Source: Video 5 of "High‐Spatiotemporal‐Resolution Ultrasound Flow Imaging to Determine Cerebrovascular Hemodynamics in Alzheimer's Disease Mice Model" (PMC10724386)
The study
The authors develop a contrast-free, ultrafast 40-MHz ultrasound method that maps blood flow speed and direction in the brains of living, anaesthetised mice through a cranial window, and apply it to wild-type and Alzheimer's disease model mice.

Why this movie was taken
It is a zoomed-in view of vessels, with left and right branches and a mainstream, in the cortical region of an Alzheimer's model mouse (3xTg, 11 months old). The signal comes from the animal's own red blood cells; no dye or microbubbles are used. Single panel: each arrow is a local flow vector, drawn only inside the recognised vessel region. Arrow hue gives direction (colour wheel), colour saturation gives speed (wheel labelled 15 mm/s), and arrow length gives relative speed, drawn at three times the scale of the companion Video 4. Data were acquired at 500 Hz and interpolated in space and time. The printed clock runs from 0.00 to 0.40 s. Scale bar 50 µm.

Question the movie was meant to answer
What are the direction and speed of blood flow in each vessel branch from instant to instant?

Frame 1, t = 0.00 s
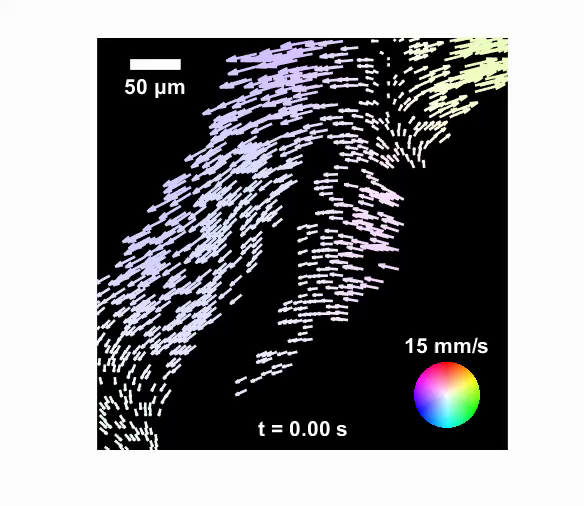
Red blood cells are moving through a branching vessel in the cortex of a living, anaesthetised 3xTg mouse, and their own ultrasound scatter shows where the blood goes. Cortical arterioles divide to deliver blood to the capillary bed, while venules merge to drain it. Each heartbeat drives a pressure wave that speeds arterial flow, and this becomes damped downstream. An anaesthetised mouse heart typically beats several times a second, so 0.40 s should span a few beats, long enough to test whether the branches pulse together or keep their directions. A single diseased animal cannot show what Alzheimer's pathology changes.

At the start, blood is already moving away from the junction on both sides: one stream sweeps into the broad left branch and down along it, the other leaves up the right branch. That divergence suggests a feeding, arteriole-like fork, though identity is not proven. Pale arrows put speeds well below 15 mm/s. Flow is slowest at the divide, where it probably splits or runs out of the imaging plane, and in the far end of the left branch, where directions scatter. In the stream below the junction, probably the mainstream, vectors point obliquely across its long axis, so its true course is uncertain.

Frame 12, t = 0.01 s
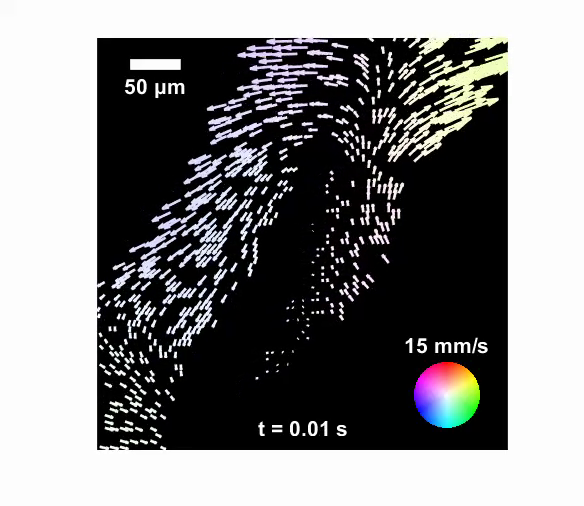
Blood is still leaving the junction into both branches, but within about 10 ms the two no longer behave alike: flow in the left branch falls by roughly 40%, while the inner right branch quickens and its outer end holds steady near 3 mm/s. A pulse arriving from a common feeder would be expected to speed up both. Arteriolar smooth muscle acts over far longer times, so active rerouting is very unlikely.

In the mainstream, the crosswise component fades first along the side nearer the left branch and at the lower end, where measured flow nearly stops. Near the junction, the remaining vectors swing to point up into the fork. That strengthens the reading of a feeding bifurcation, since blood cannot cross a vessel wall. Vectors at the far end of the left branch also turn, against its outflow.

The left branch and upper mainstream gain a similar sideways velocity, roughly 0.7–1 mm/s, but the outer right branch and far end hardly share it. Whole-brain motion should carry so small a field together, so regionally uneven tracking error may explain much of it. A real pressure-driven shift between branches remains possible.

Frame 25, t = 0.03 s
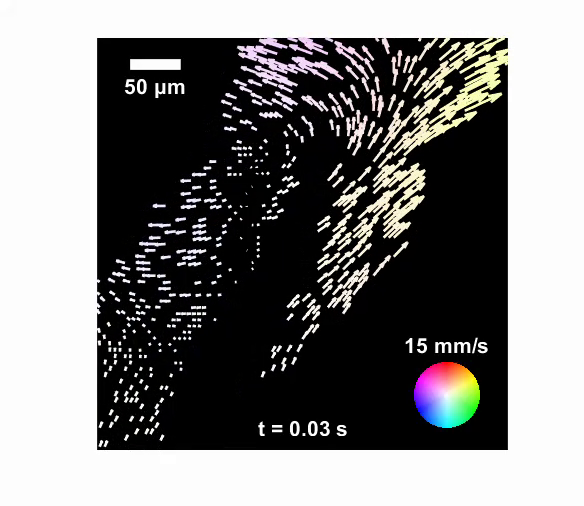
Blood now surges up the mainstream into the fork: over about 20 ms, its near-stalled vectors first point upward, then lengthen and align with the vessel's axis, including at the lower end. This supports the mainstream as the feeder, and the rapid rise would suit the upstroke of an arterial pulse, though no full beat has been seen yet.

The left branch does not share the surge. Its descending limb slows steadily, nearly stalling along its inner side, while blood near the junction still moves briskly but veers outward. The right branch stays fast, with only a slight turn. More inflow without matching outflow cannot balance in this plane, so blood may be leaving out of plane, or the measured velocities are biased.

A single velocity added everywhere does not fit. Most regions gain a similar upward component, roughly 0.3–0.7 mm/s, but the sideways gain is concentrated in the mainstream and the upper left limb, and the right branch hardly shares it. Brain motion may contribute, but speeds of millimetres per second sustained this long would probably require unusually large displacement.

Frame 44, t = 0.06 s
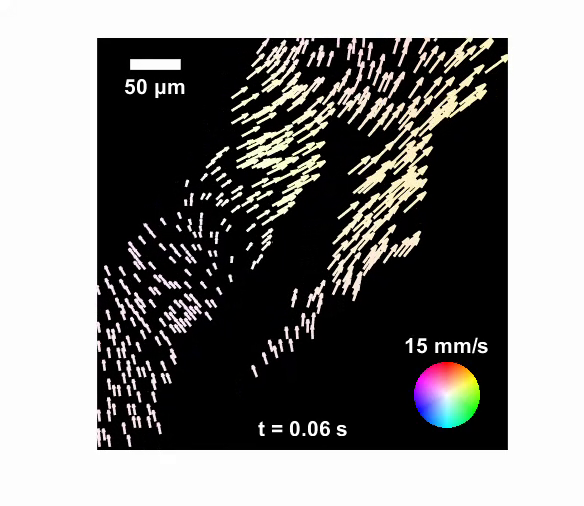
Blood in the upper left branch appears to reverse within about 30 ms. Vectors turn toward the junction first along the inner side of the upper limb. The stretch beside the junction follows, swinging from outward through upward. At the bend they still point upward across the vessel, and at the far end obliquely upward, so the lower part of the branch has not yet clearly reversed. Mainstream flow persists toward the fork, and the right branch still carries blood away, slightly slower.

A reversed pressure difference could do this if the left branch links to another supply, as cortical surface vessels often do. The staggered timing argues against that: pressure waves in small arteries typically travel fast enough to cross a few hundred micrometres in about a millisecond, so a connected segment should reverse almost together. Two inflows without a faster outflow also do not balance, and the upward component rises together in both vessels. Out-of-plane flow, or tracking and interpolation errors, probably contribute.

The first note's steady feeding fork is therefore weakened: only the mainstream-to-right-branch route keeps its direction over this interval.

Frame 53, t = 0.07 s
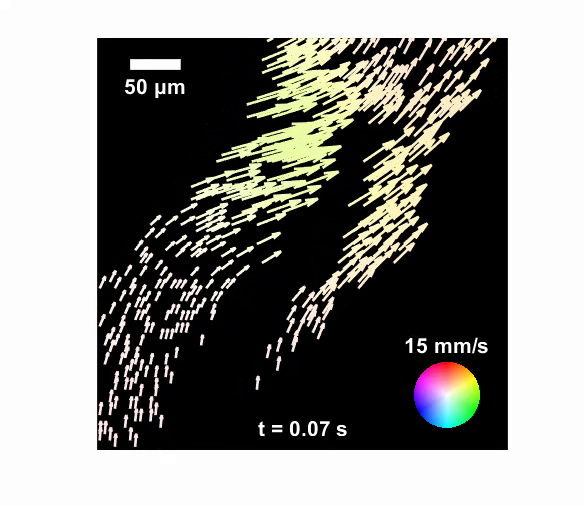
The left branch completes its apparent reversal: over about 10 ms its blood comes to run toward the junction along its whole length, with far-end vectors turning from oblique to follow the vessel's curve. Flow is fastest in the upper limb, where it gains speed steadily, and slowest at the far end. That alignment weakens my earlier far-end objection to a real reversal.

Mainstream blood still enters the junction and the right branch still carries it away, so the fork now resembles a confluence, as where venules merge. But it looked divergent at the start, so neither pattern alone identifies the vessel. In vessels this small viscosity dominates, so flow should follow its pressure gradient almost instantly; real reversal would need that gradient to flip.

The right branch shows no matching acceleration, and the fastest upper-limb vectors tilt toward the inner wall. Out-of-plane flow or a tracking bias therefore probably still contributes. A return to outflow at heartbeat rhythm would favour a cardiac-linked cause, though pulsatile motion could mimic it.

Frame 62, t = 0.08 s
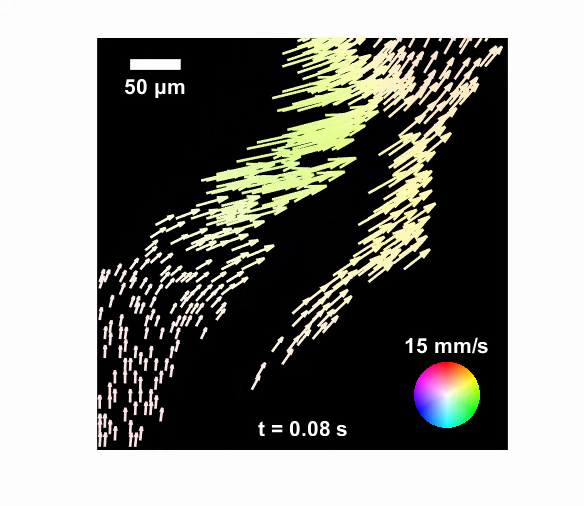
Blood in the left branch continues its apparent run toward the junction and speeds up. Over about 10 ms the fast zone extends from the upper limb down toward the bend, while the far end stays slow. The mainstream also quickens, most clearly at its lower end, where vectors lengthen and turn along the vessel.

Both apparent inflows have therefore grown, yet blood in the right branch leaves no faster, so the imbalance widens. A confluence would need a faster or wider outlet, or vessels leaving the plane.

Much of the gain is sideways: upper-limb vectors cut toward the inner wall, and those in the middle mainstream tilt across its axis. Ultrasound generally measures motion across the beam less accurately than along it, so tracking bias or out-of-plane flow probably contributes. Uniform brain motion fits poorly, because the right branch and far end do not share the change. No return toward outflow is visible yet, so a heartbeat rhythm remains untested.

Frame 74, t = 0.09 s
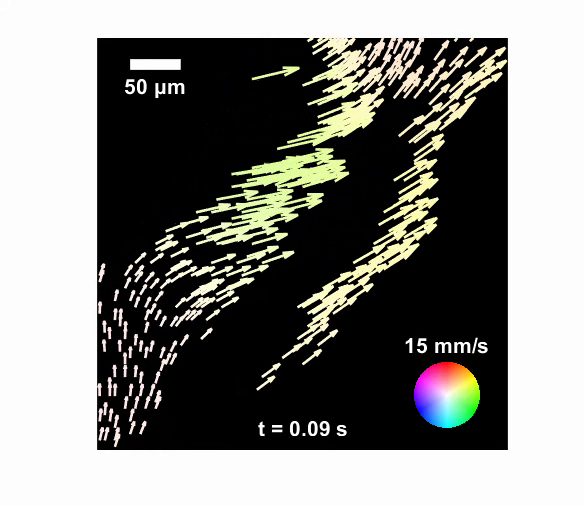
Blood in the left branch still runs toward the junction, but the apparent inflow has begun to ease where it meets the fork: vectors there shorten over about 10 ms, while the fastest stretch shifts down the upper limb and the bend gains speed. The far end stays slow and directed upward.

This fast zone retreats against the blood's own direction at several millimetres per second. Red cells therefore cannot be carrying it, and it is far too slow for a typical arterial pressure wave. A continuous vessel of similar calibre should change speed nearly together along its length, so drifting tracking bias or out-of-plane flow probably contributes.

The mainstream quickens at its lower end, where vectors also turn more sideways, while its middle slows slightly. The outer right branch modestly speeds up, so the mismatch between inflow and outflow narrows but does not clearly close. The slowing near the junction might begin a return toward outflow, but no vectors there have reversed, so a heartbeat rhythm remains unproven.

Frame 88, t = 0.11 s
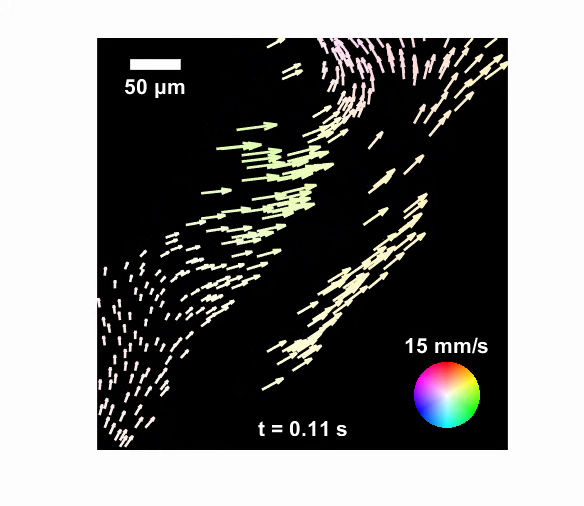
Blood in the left branch loses its drive toward the junction over about 20 ms. Beside the junction, vectors shorten and swing from junctionward through upward to slightly outward. The upper limb and bend slow while still pointing toward the junction or across to the inner wall, and the far end stays slow and upward. This strengthens the suspected return toward outflow, led by the stretch nearest the fork. If the rest follows, the cycle would be roughly compatible with an anaesthetised mouse's heartbeat, though none is complete.

Mainstream blood still heads into the fork, more slowly through the middle, and the right branch still drains it, slightly slower. Vectors thin out in the upper mainstream, probably from lost detection, since a vessel would not close so quickly.

The curl of directions by the junction is unlikely to be an eddy, because viscosity dominates here. Blood may leave beyond the view, or pulsatile motion and tracking bias may still contribute.

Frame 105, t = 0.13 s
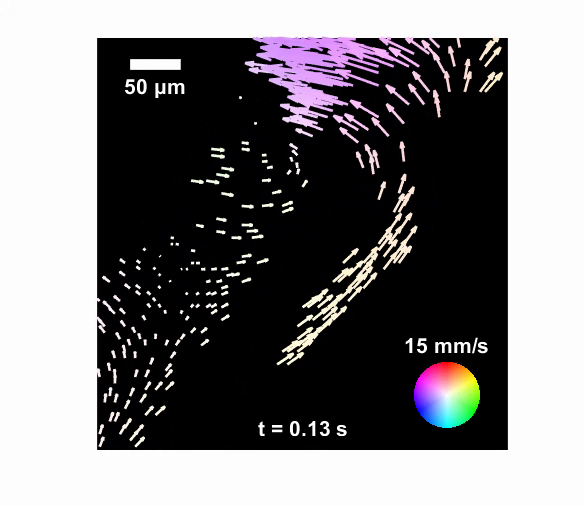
Blood beside the junction now turns strongly out into the left branch, reaching the fastest outflow there so far. Over about 20 ms, vectors swing from upward to outward and lengthen, bearing out the suspected return. The upper limb only slows, still pointing weakly junctionward, and the bend nearly stalls. Outflow and residual inflow therefore meet head-on, which one closed tube cannot sustain. The boundary creeps down the branch at a few millimetres per second, again too slowly for a typical pressure wave, so out-of-plane flow or lagging tracking bias probably contributes.

The upper mainstream bends toward the left branch, restoring the feeding-fork pattern, and the divide shifts into the right branch, whose outer end still flows away. Yet the mainstream slows, so a fresh inflow pulse does not explain the gain.

Outflow, inflow and outflow near the junction span about 0.13 s. Outflow was already falling just after 0.00 s and is still rising now, so any full cycle is longer than this, slower than 8 Hz: plausible for an anaesthetised mouse's heartbeat, and faster than typical breathing if not much longer. A cardiac-linked cause is possible, but pulsatile tissue motion would share that rhythm.

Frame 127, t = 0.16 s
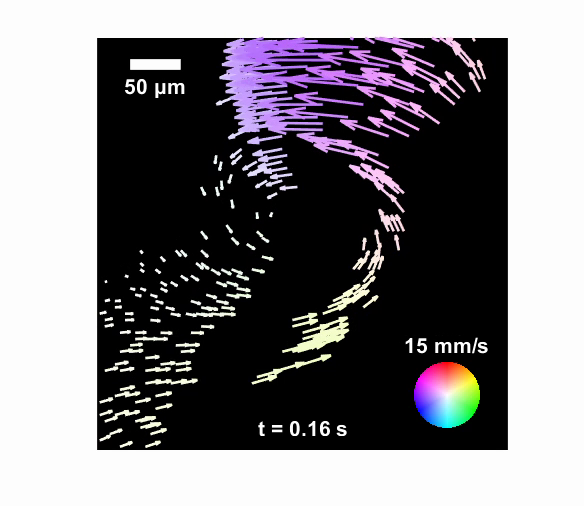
Blood appears to pour into the left branch faster than at any earlier time, and the right branch, where the divide sat, seems to join in supplying it. Over about 30 ms the last outward vectors in the right branch swing across it, those nearer the fork turning toward the junction, and upper-mainstream vectors lean the same way. Only the sideways component has flipped, by about 2 mm/s: the upward component in the right branch, which points away from the fork, stays near 1.9 mm/s. A real return of blood should reverse both, so this supply is doubtful.

Downstream, flow does not balance either. Upper-limb vectors turn from junctionward through downward to outward as the outflow boundary advances about 60 µm, again only a few millimetres per second. The fast stream points at the outer wall and ends near almost stalled blood, while vectors at the far end quicken across the vessel. The lower mainstream also tilts across its axis. Lateral tracking bias, out-of-plane vessels or tissue motion probably contribute.

Outflow is still rising, so any cycle lasts at least about 0.16 s, roughly 6 Hz or slower, still plausible for an anaesthetised mouse's heart.

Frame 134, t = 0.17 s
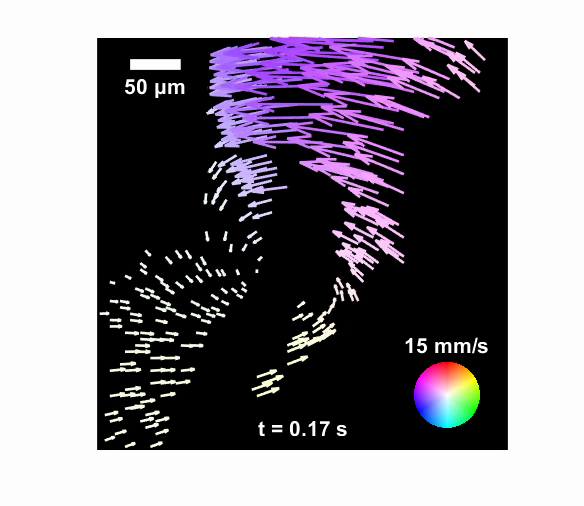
Blood beside the junction appears to pour into the left branch still faster, with speed now a large share of the 15 mm/s scale, alongside a stronger sideways draw from the right branch and the upper mainstream. The pulse of outflow has therefore not peaked within view.

Over about 10 ms, vectors in the middle mainstream swing from along the vessel, through upward, to pointing across it at the inner wall, and this turn works its way roughly 60 µm down the vessel. In the left branch, the outflow boundary creeps toward the bend at a few millimetres per second. The bend and far end hardly change, while the lower mainstream loses much of its older crosswise drift.

The right branch, mainstream and upper left branch thus gain the same sideways component in step, roughly 1.4–2.3 mm/s, while their upward components change by no more than about 0.3 mm/s. Separate pressure gradients in differently oriented vessels would not readily do that. A spatially graded lateral tracking or interpolation bias fits better. Tissue motion at this speed would displace the brain implausibly far, though smaller pulsations may contribute.

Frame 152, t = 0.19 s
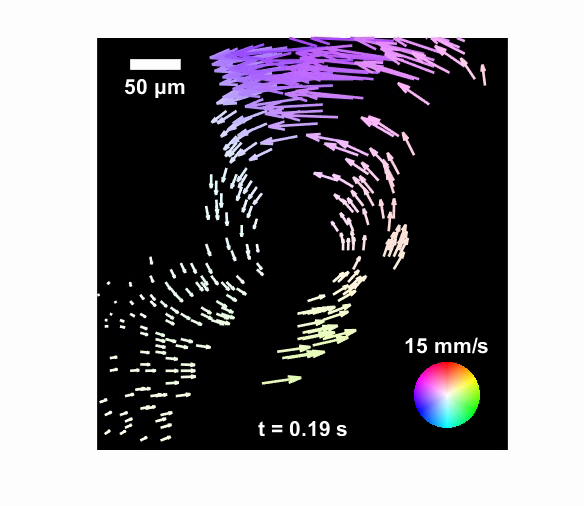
Blood now follows a continuous arch, up the mainstream, across the junction and down the upper left branch. This restores the feeding-fork route seen at the start and replaces much of the implausible cross-wall flow. Over about 20 ms, middle-mainstream vectors turn from crosswise to along the vessel, outer wall first, while upper-limb vectors shorten and swing from outward to downward.

The sideways surge is probably just past its peak: it weakens first at its lower edge and withdraws tens of micrometres toward the junction, where outflow remains fast. The right branch still feeds inward, though its outermost vectors tilt upward. If outflow also peaked at or before 0.00 s, the cycle lasts roughly 0.17 s or more.

Flow still does not balance. The bend runs obliquely toward its inner wall, the far end slows while still drifting crosswise, and the lower mainstream quickens mostly sideways. Because both vessels lose the same sideways component together, depth-dependent tracking or interpolation bias remains likely, perhaps overlying real axial flow.

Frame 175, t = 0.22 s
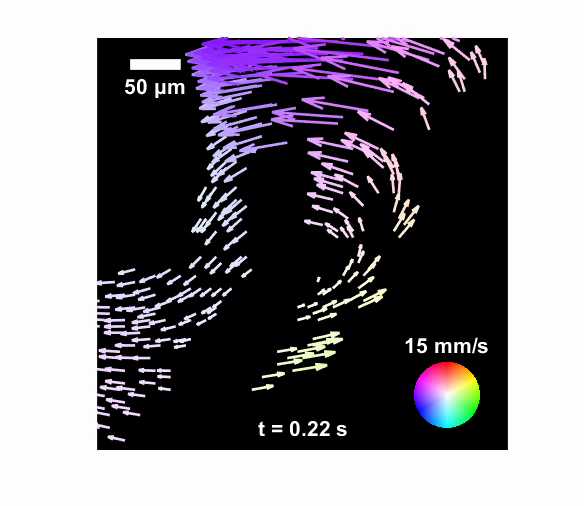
Blood now appears to run outward through the upper left branch and bend, as a supplied branch should. The bend and far end stall, then switch almost together within about 10 ms, and afterwards they change little. But only the bend turns outward along the vessel, and obliquely. The far end flips from crosswise toward its inner side to crosswise toward its outer side, with almost no component along depth. Near-simultaneous switching could suit a connected tube, yet a purely sideways jump fits lateral tracking error better than reversed flow. The lower mainstream still points the opposite way at the same depth, so a bias that varies only with depth is less likely.

I was wrong that the surge was past its peak: outflow beside the junction strengthens again by 0.22 s. If one peak preceded 0.00 s, a cycle lasts at least 0.22 s, under about 4.5 Hz, which is slow for many anaesthetised mice and weakens the heartbeat link.

The right branch still feeds inward only through its sideways component, while inner-wall vectors in the middle mainstream turn crosswise again. Real outflow and lateral velocity error therefore probably coexist.

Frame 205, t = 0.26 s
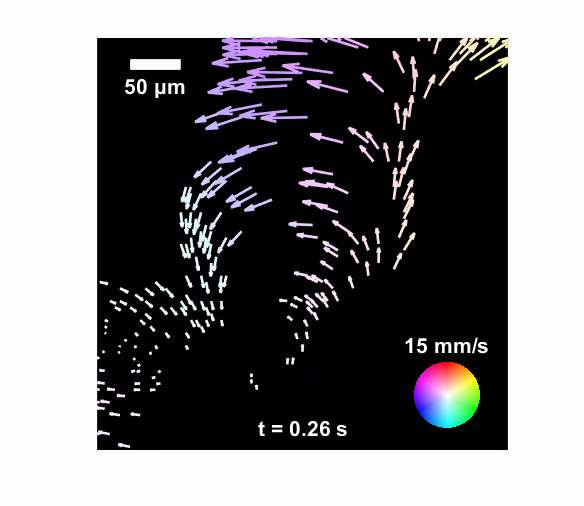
Blood now appears to leave the junction by both branches, as at 0.00 s. The outer right branch turns from feeding inward, through upward, to fast outflow over about 30 ms, so the divide returns to the fork. Its sideways component flips by several millimetres per second while its upward component stays near 2 mm/s, so a lateral velocity error could mimic the whole switch. Outflow beside the junction holds strong until about 0.24 s, then eases. A slowing left branch beside a fast right one also opened the movie, so this may be the first recurrence: about 0.26 s, roughly 4 Hz. That is slow, but possible for a deeply anaesthetised mouse heart. A new left-branch reversal would strengthen the case.

The outward turn at the bend and far end, which I took as supply, was brief. The bend and lower mainstream stall almost together near 0.25 s, losing opposite sideways motions. Lower-limb vectors then align down the vessel, while those beyond the bend turn weakly toward its inner side. Crosswise vectors at the middle mainstream's inner wall keep velocity error likely, though blood leaving the plane is not excluded.

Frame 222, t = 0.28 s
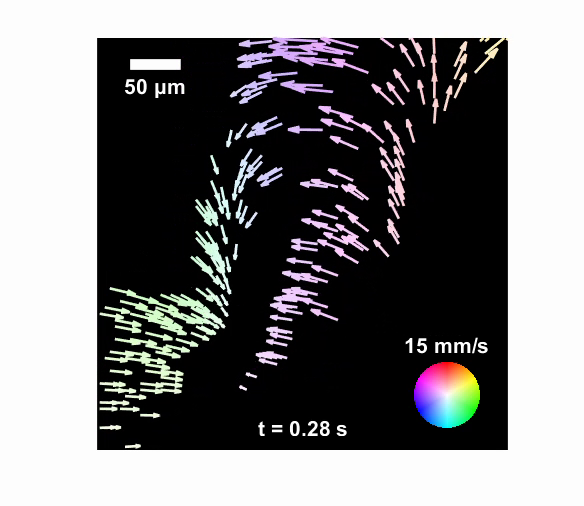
Blood coming down the upper left limb now runs into vectors that cut sideways across the lower limb. From about 0.27 s, the weak drift beyond the bend strengthens and spreads to the far end within roughly 10 ms, until vectors there point firmly across the vessel at its inner wall. They carry almost no component back up toward the bend, so this resembles a crosswise velocity more than backflow. Blood cannot cross that wall, so either a vessel leaves the plane there or, more probably, the lateral velocity is biased: vectors along the upper limb's outer wall tilt inward too, and lower-mainstream vectors quicken mostly crosswise toward the left branch.

Beside the junction, outflow into the left branch dips until about 0.27 s and then recovers, drawing from the inner right branch as its vectors swing back toward the fork. Only the outer right branch still clearly drains away. The upper limb therefore does not repeat the opening reversal, so my 4 Hz recurrence is weakened; the earlier match was probably only partial, and no heartbeat period is established.

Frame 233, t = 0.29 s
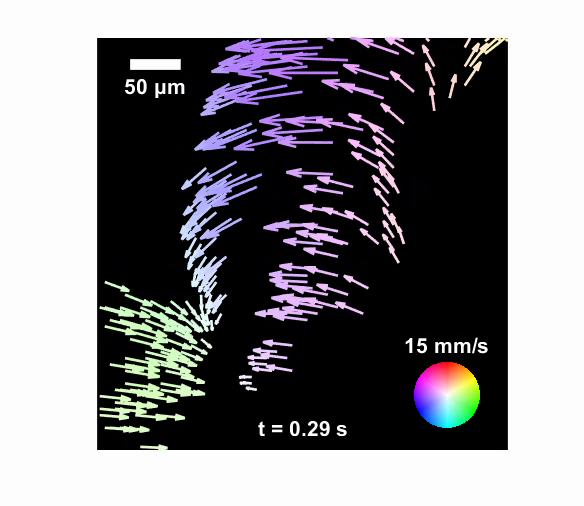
Blood pours into the left branch faster again, and over about 10 ms the surge spreads from beside the junction down most of the upper limb. Its outer-wall vectors turn from inward, through downward, to outward, advancing roughly 150 µm. That is quicker than the earlier creeping boundaries, but still far too slow for a typical arterial pressure wave.

The crosswise drift at the far end quickens by about half or more, so the upper and lower limbs now carry opposite sideways components that meet at the bend. Along depth, however, both limbs move away from the fork or nearly stand still, so the apparent collision is largely sideways. A vessel draining out of plane there remains possible, but no outlet is visible. Whole-field brain motion fits poorly, because the opposing components strengthen together. The middle mainstream again turns more crosswise, so lateral velocity error remains likely.

The outer right branch still drains away. Outflow beside the junction has now risen three times, around 0.17, 0.22 and 0.29 s. Such short spacings are too fast for one surge per heartbeat in an anaesthetised mouse, so surges alone cannot mark beats.

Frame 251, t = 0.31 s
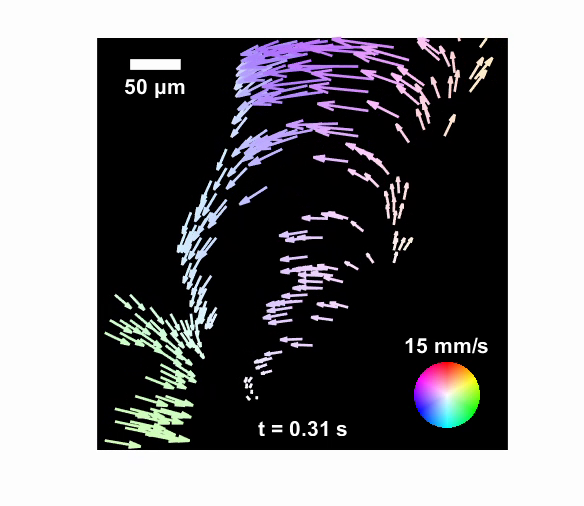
Blood now runs along the upper left branch instead of into its outer wall. Over about 20 ms, outer-wall vectors turn from outward to downward, and the surge withdraws roughly 100 µm toward the junction, where outflow stays fast. The middle mainstream's outer wall also turns lengthwise and then slightly outward, while its inner wall remains crosswise. Blood cannot spread apart inside one vessel without a source, so lateral velocity error probably coexists with real axial flow. The lowest mainstream tip nearly stalls.

A similar arch formed near 0.19 s, but the strong drift across the lower limb was absent then and persists now. This partial repeat cannot establish a heartbeat period.

That crosswise drift now tilts downward, away from the fork, as the downward component strengthens through the bend and far end. The place where it meets the upper-limb stream slips slightly around the bend. A steady outward flow with a fading sideways error on top would look like this, and the idea of a vessel draining out of plane at the bend is weakened.

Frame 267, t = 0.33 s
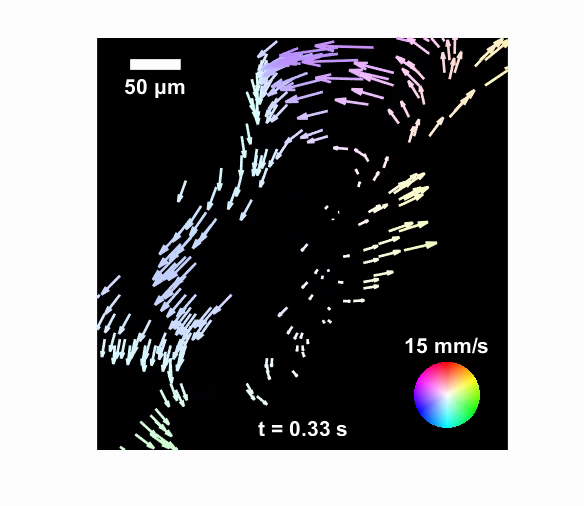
Blood now leaves the fork by both branches while the inner half of the mainstream beneath it nearly stalls, so the arch seen at 0.31 s breaks. Over about 20 ms, crosswise vectors at the mainstream's inner wall shrink almost to nothing, while those along its upper outer wall swing from upward to outward and lengthen, keeping an upward component near 1 mm/s. Blood cannot cross that wall, so lateral velocity error or an out-of-plane supply probably explains this.

In the left branch, outflow beside the junction eases and outer-wall vectors turn downward. Beyond the bend, the crosswise drift turns downward and partly outward, nearest the bend first, leaving only a weaker slant toward the inner wall at the far end. The edge of that drift shifts about 100 µm down the branch in some 15 ms, again a few millimetres per second, and a fixed drain at the bend now looks unlikely. The lower limb thereby comes to carry blood outward along its length.

The outer right branch turns more outward as the left slows. That pairing also occurred near 0.26 s, too recently to be one heartbeat apart, so it cannot mark beats.

